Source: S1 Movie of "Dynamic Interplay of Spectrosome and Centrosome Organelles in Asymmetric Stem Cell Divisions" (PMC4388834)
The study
The authors use time-lapse live imaging and tracking in the Drosophila testis to follow two organelles of male germline stem cells (GSCs), the centrosome and the spectrosome (a spherical cytoskeletal organelle), in wild type and when one of them is removed by mutation. GSCs surround the hub cells at the testis tip; apical means the side of the GSC facing the hub, basal the opposite side.

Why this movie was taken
It is an example of spectrosome live imaging in a DSas4-mut GSC, which lacks centrosomes. Greyscale, single panel, 109 by 122 pixels. The paper visualises spectrosomes with Short Adducin-GFP and, in a related figure, cell boundaries and spindles with α-tubulin-GFP; the legend does not list this movie's markers, so having both here is likely but unsure. Z-stacks were overlaid. Red arrowhead: spectrosome. Magenta asterisk: hub cells. Yellow dashed line: cell outline. Clock appears to be h:min, with 00:40 in the last frame; the methods give 1 to 2 min intervals for shorter recordings. No scale given.

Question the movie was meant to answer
Where is the spectrosome in a GSC without centrosomes, and does its position change over time?

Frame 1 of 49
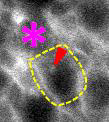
This germline stem cell (GSC) sits against the hub, the somatic niche at the testis tip. Hub signals maintain stem cell identity, and adhesion gives the GSC an apical side facing the hub and a basal side facing away. Other work shows that in wild-type males the mother centrosome usually stays near the hub interface, and the spindle forms perpendicular to it, so one daughter keeps niche contact and the other is displaced to differentiate. The spectrosome, a ball of spectrin, adducin and associated membrane, is another candidate polarity landmark. DSas4 is needed to build centrioles, so this mutant asks where the spectrosome goes, and whether it holds its place, without centrosomes to guide or anchor microtubules.

The GSC appears to be in interphase: a large, dark oval, probably the nucleus excluding the cytoplasmic label, fills much of its middle and basal part, with paler cytoplasm around it and no visible spindle. The spectrosome, faint and partly masked by the arrowhead, lies at the tip, between the hub-facing membrane and the nucleus. It therefore begins on the apical side, though not pressed against the hub interface. Apical placement evidently can occur without centrosomes; one frame cannot tell whether it is anchored there or passing through.

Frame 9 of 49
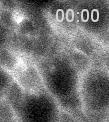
The cell has had no time to change. The clock still reads 00:00, and the GSC and its neighbours match the opening view, so that view was probably an annotated still of this same time point. The apparent steadiness of the spectrosome is therefore not yet evidence of anchoring.

With the arrowhead gone, the spectrosome is probably the small, faint spot at the hub-facing edge of the dark nuclear region, toward one flank of the cell. Cytoplasm separates it from the hub interface, so it is apical but lies closer to the nucleus than to the hub-facing cortex. Because the z-planes are overlaid, the spot could sit above or below the nucleus rather than beside it.

The dark nuclear region is intact and no spindle is visible, which still fits interphase. This is the starting position from which any movement can be judged.

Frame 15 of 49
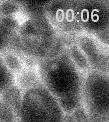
The spectrosome holds its place over these first six minutes. The clock advances one minute per frame, and the faint spot stays on the same hub-facing shoulder of the dark nuclear region, shifting by no more than about its own width and fading almost into the cytoplasm around 3 min. Short-term apical positioning therefore does not require centrosomes in this GSC. Links to the cortex, to the nuclear surface or to microtubules nucleated elsewhere could hold it, but a large organelle in crowded cytoplasm may also simply diffuse slowly, so six minutes cannot show anchoring.

The GSC remains in interphase, with its nuclear region intact and no spindle. Its neighbours change more: small compartments near the hub become sharply outlined, and the label in the adjacent cell redistributes. Tissue movement or a slight focus drift probably explains much of this, making the spectrosome's position relative to its own nucleus the more trustworthy measure.

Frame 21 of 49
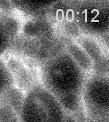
The spectrosome begins to leave its apical position. The faint spot holds the hub-facing shoulder of the dark nuclear region through 9 min, staying visible though dim. From about 10 min it appears just inside that region's outline, and by 12 min it lies a little more than its own width further from the hub. The nuclear region becomes rounder and shifts slightly hubward over the same minutes, so a small part of the apparent movement probably comes from the nucleus sliding past the spot.

The spectrosome is cytoplasmic, so the overlap suggests that it lies above or below the nucleus in the overlaid planes; a nuclear structure cannot be excluded. It remains in the cell's apical half. Nine still minutes followed by slow movement would fit a tether that has loosened, but a shift this small is also within reach of diffusion. With the nuclear region dark and intact and no spindle visible, the GSC still appears to be in interphase.

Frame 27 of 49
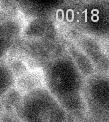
The spectrosome keeps moving away from the hub, along the flank of the nucleus. The faint spot is dim, and dimmest near 17 min, but each minute it lies slightly basal to where it was the minute before, and by 18 min it has gone from the hub-facing shoulder to about the middle of the nuclear region's flank. The nuclear region itself stays nearly in place, so tissue drift does not explain the shift.

Movement in one direction, about one spot-width in six minutes, fits an organelle no longer held apically and sliding past the nuclear surface. Slow cytoplasmic flow, rotation of the nucleus carrying an attached spectrosome, or transport along non-centrosomal microtubules could all do this; diffusion would be expected to wander more, though six minutes cannot exclude it. A pale patch also comes and goes over the dark region of a neighbouring cell, so the identity of the spot rests mainly on its continuity with the one the authors marked.

The nuclear region remains dark and intact and no spindle is visible, so the GSC is still in interphase and division is not driving the movement.

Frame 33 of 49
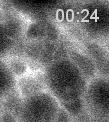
The spectrosome completes its passage to the basal side of the nucleus. From mid-flank the spot can be followed each minute round the nuclear region, reaching its basal part at 20 min and the basal edge of the darkest core by 22 to 23 min, roughly twice as fast as before; it then stops. Since about 9 min it has travelled more than half the nuclear region's length, while the nuclear region has hardly moved.

Apical position is therefore not fixed in this centrosome-less GSC. The curved path along the nuclear edge suggests that the organelle follows the nuclear surface, or is carried by a turning nucleus or by cytoplasmic flow. A tethered spectrosome would not be expected to travel this far, and the one-way course makes free diffusion less likely, but nothing here reports motors or microtubules. The overlaid planes also leave a nuclear structure possible.

At 24 min the interior of the nuclear region becomes paler in a single minute, while neighbouring nuclei stay as dark as before. Cytoplasmic label may be starting to enter the nucleus, as at mitotic entry, although one frame could also be a focal shift. No spindle is visible.

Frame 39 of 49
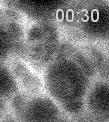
The GSC probably enters mitosis, with its spectrosome on the basal side. Between 25 and 28 min the nuclear region widens to roughly one and a half times its earlier width, rounds up and pushes into the neighbour, and its interior, which excluded the label strongly, becomes about twice as bright and stays so. Neighbouring nuclei do not change, so bleaching or a general focus shift is unlikely. The simplest reading is that the nuclear envelope has become permeable and cytoplasmic label is entering the nuclear space, while membrane-bound organelles remain excluded. In Drosophila male meiosis and in neuroblasts, an envelope persists around the spindle in this way [PMC5004606, PMC8491657]. In this study's control movie, a GSC nucleus also widens and pales before the cell divides.

The spectrosome stays near the basal edge of the nuclear region through 27 min, so it does not return to the hub before the change. From 28 min the spot draws out into a pale streak and cannot be separated from it. The streak could be an early spindle, if tubulin is labelled here, or spectrosome material.

The small dark compartment at the basal end, visible since the first few minutes, does not enlarge or pale with the nucleus, so it is probably a separate structure.

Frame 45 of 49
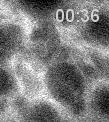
The GSC appears to stay in mitosis, and a probable spindle lies within the enlarged nuclear space. The space remains broad and half-filled with label, at the level reached by about 28 min, while neighbouring nuclei stay dark. A faint pale streak crosses it, clearest at 34 min, with darker areas on both sides that may hold chromosomes. The streak points roughly along the axis from the hub to the basal side. If it is the spindle, an acentrosomal spindle has formed nearly perpendicular to the hub interface, the direction that would leave one daughter at the niche. Another DSas4-mutant GSC in this study shows a similar, brighter streak inside its rounded nuclear space before it divides. The streak is close to the noise here, however, and could be folded membrane or spectrosome material.

The spectrosome can no longer be singled out: weak patches in the basal half at 34 and 36 min lie on or near the streak. Nothing marks a return to the hub side. In female DSas-4 mutant GSCs, an acentrosomal spindle pole associates with the spectrosome [PMC1971134]; whether that happens here cannot be seen.

The adjacent cell's label remains concentrated along the GSC border, becoming less distinct by 36 min.

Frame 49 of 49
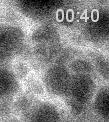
The GSC most likely divides as the recording ends. The enlarged nuclear space is rounded at 38 min, lengthens at 39 min along the axis of the earlier pale streak, and by 40 min is split into two dark compartments still joined by a paler bridge, with a wedge of cytoplasm cutting in from one flank. The change is much larger in this cell than in the tissue around it, which argues against drift or a general focus shift. After the earlier widening and paling, it fits anaphase to telophase, with the wedge as a cleavage furrow. A control GSC in this study splits in the same way, and there the authors outline two daughters. Without a chromosome or membrane marker this remains an inference, and overlap with a neighbouring compartment is the main alternative.

The division axis points roughly at the hub, so one daughter compartment lies on the hub side and the other further away. This centrosome-less GSC therefore seems able to divide in the usual orientation, although the recording ends before either daughter's contact with the niche can be judged.

The spectrosome can no longer be identified, so the daughter that receives it is unknown. The small basal compartment persists beside the distal daughter, supporting its reading as a separate structure.

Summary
A male GSC takes its polarity from the hub, which it contacts on its apical side. In wild type, other work shows that the mother centrosome usually stays near this interface [PMC5235350] and the spindle forms perpendicular to it [PMC2930853]. Without DSas4 the cell lacks centrosomes, so the spectrosome must be positioned, if at all, by cortical links, the nuclear surface or non-centrosomal microtubules.

The GSC starts in interphase with the marked spectrosome on the hub-facing shoulder of the nuclear region. The faint spot stays there for about 9 min, then travels one way along the nuclear flank, reaching mid-flank by 18 min and the basal edge of the nuclear core by 22 to 23 min. It stays basal until 27 min. Between 24 and 28 min the nuclear space pales and widens while neighbouring nuclei do not change, probably because the GSC enters mitosis. The spot then merges into a pale streak, possibly an acentrosomal spindle. At 39 min the space lengthens and at 40 min it splits into two compartments along an axis pointing roughly at the hub, so the GSC most likely divides.

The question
The movie answers that the spectrosome starts apically and, in this cell, does not stay there. The arrowhead in frame 1 places it between hub-facing membrane and nucleus, and it remains there to frame 18 (9 min). Frames 19 to 32 (10 to 23 min) show a gradual, trackable shift to the basal side, by more than half the nuclear region's length, and it is still basal in frame 36 (27 min). I hold the shift with moderate confidence: the spot is faint, and the overlaid planes cannot exclude a nuclear structure. Its place during the apparent division, and the daughter that inherits it, are not seen. In this study's other movies a control GSC keeps its spectrosome basal and another mutant GSC has it apical, so apical placement fits the mutant pattern while the later movement shows that it can change. One mutant cell cannot show that centrosome loss causes mobility.

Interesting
1. The spectrosome reaches the basal side a few minutes before the nuclear space pales at 24 to 28 min. The order could be coincidence, or the organelle could be released or moved as the cell prepares for mitosis. Confidence is moderate for the order and low for any link. Tracking a spectrosome marker with tubulin and a nuclear-envelope marker through several mutant divisions would test it.

2. A pale streak crosses the enlarged nuclear space at about 30 to 36 min, clearest at 34 min, nearly along the later division axis. It could be a spindle formed without centrosomes, which would be oriented toward the hub, or drawn-out spectrosome material. In female DSas-4 mutant GSCs the acentrosomal spindle pole meets the spectrosome [PMC1971134]. Confidence is low. Separate tubulin and adducin colours would tell them apart.

3. The adjacent cell's label is concentrated along its GSC border from about 14 min through 34 min, then evens out by 40 min. This could be transient cortical cytoskeleton enrichment, compression by the rounding GSC during the later part, or membrane tilting through the imaged planes. Confidence is moderate that the pattern changes, low about its cause. Separate membrane and tubulin markers, viewed plane by plane, would distinguish these.

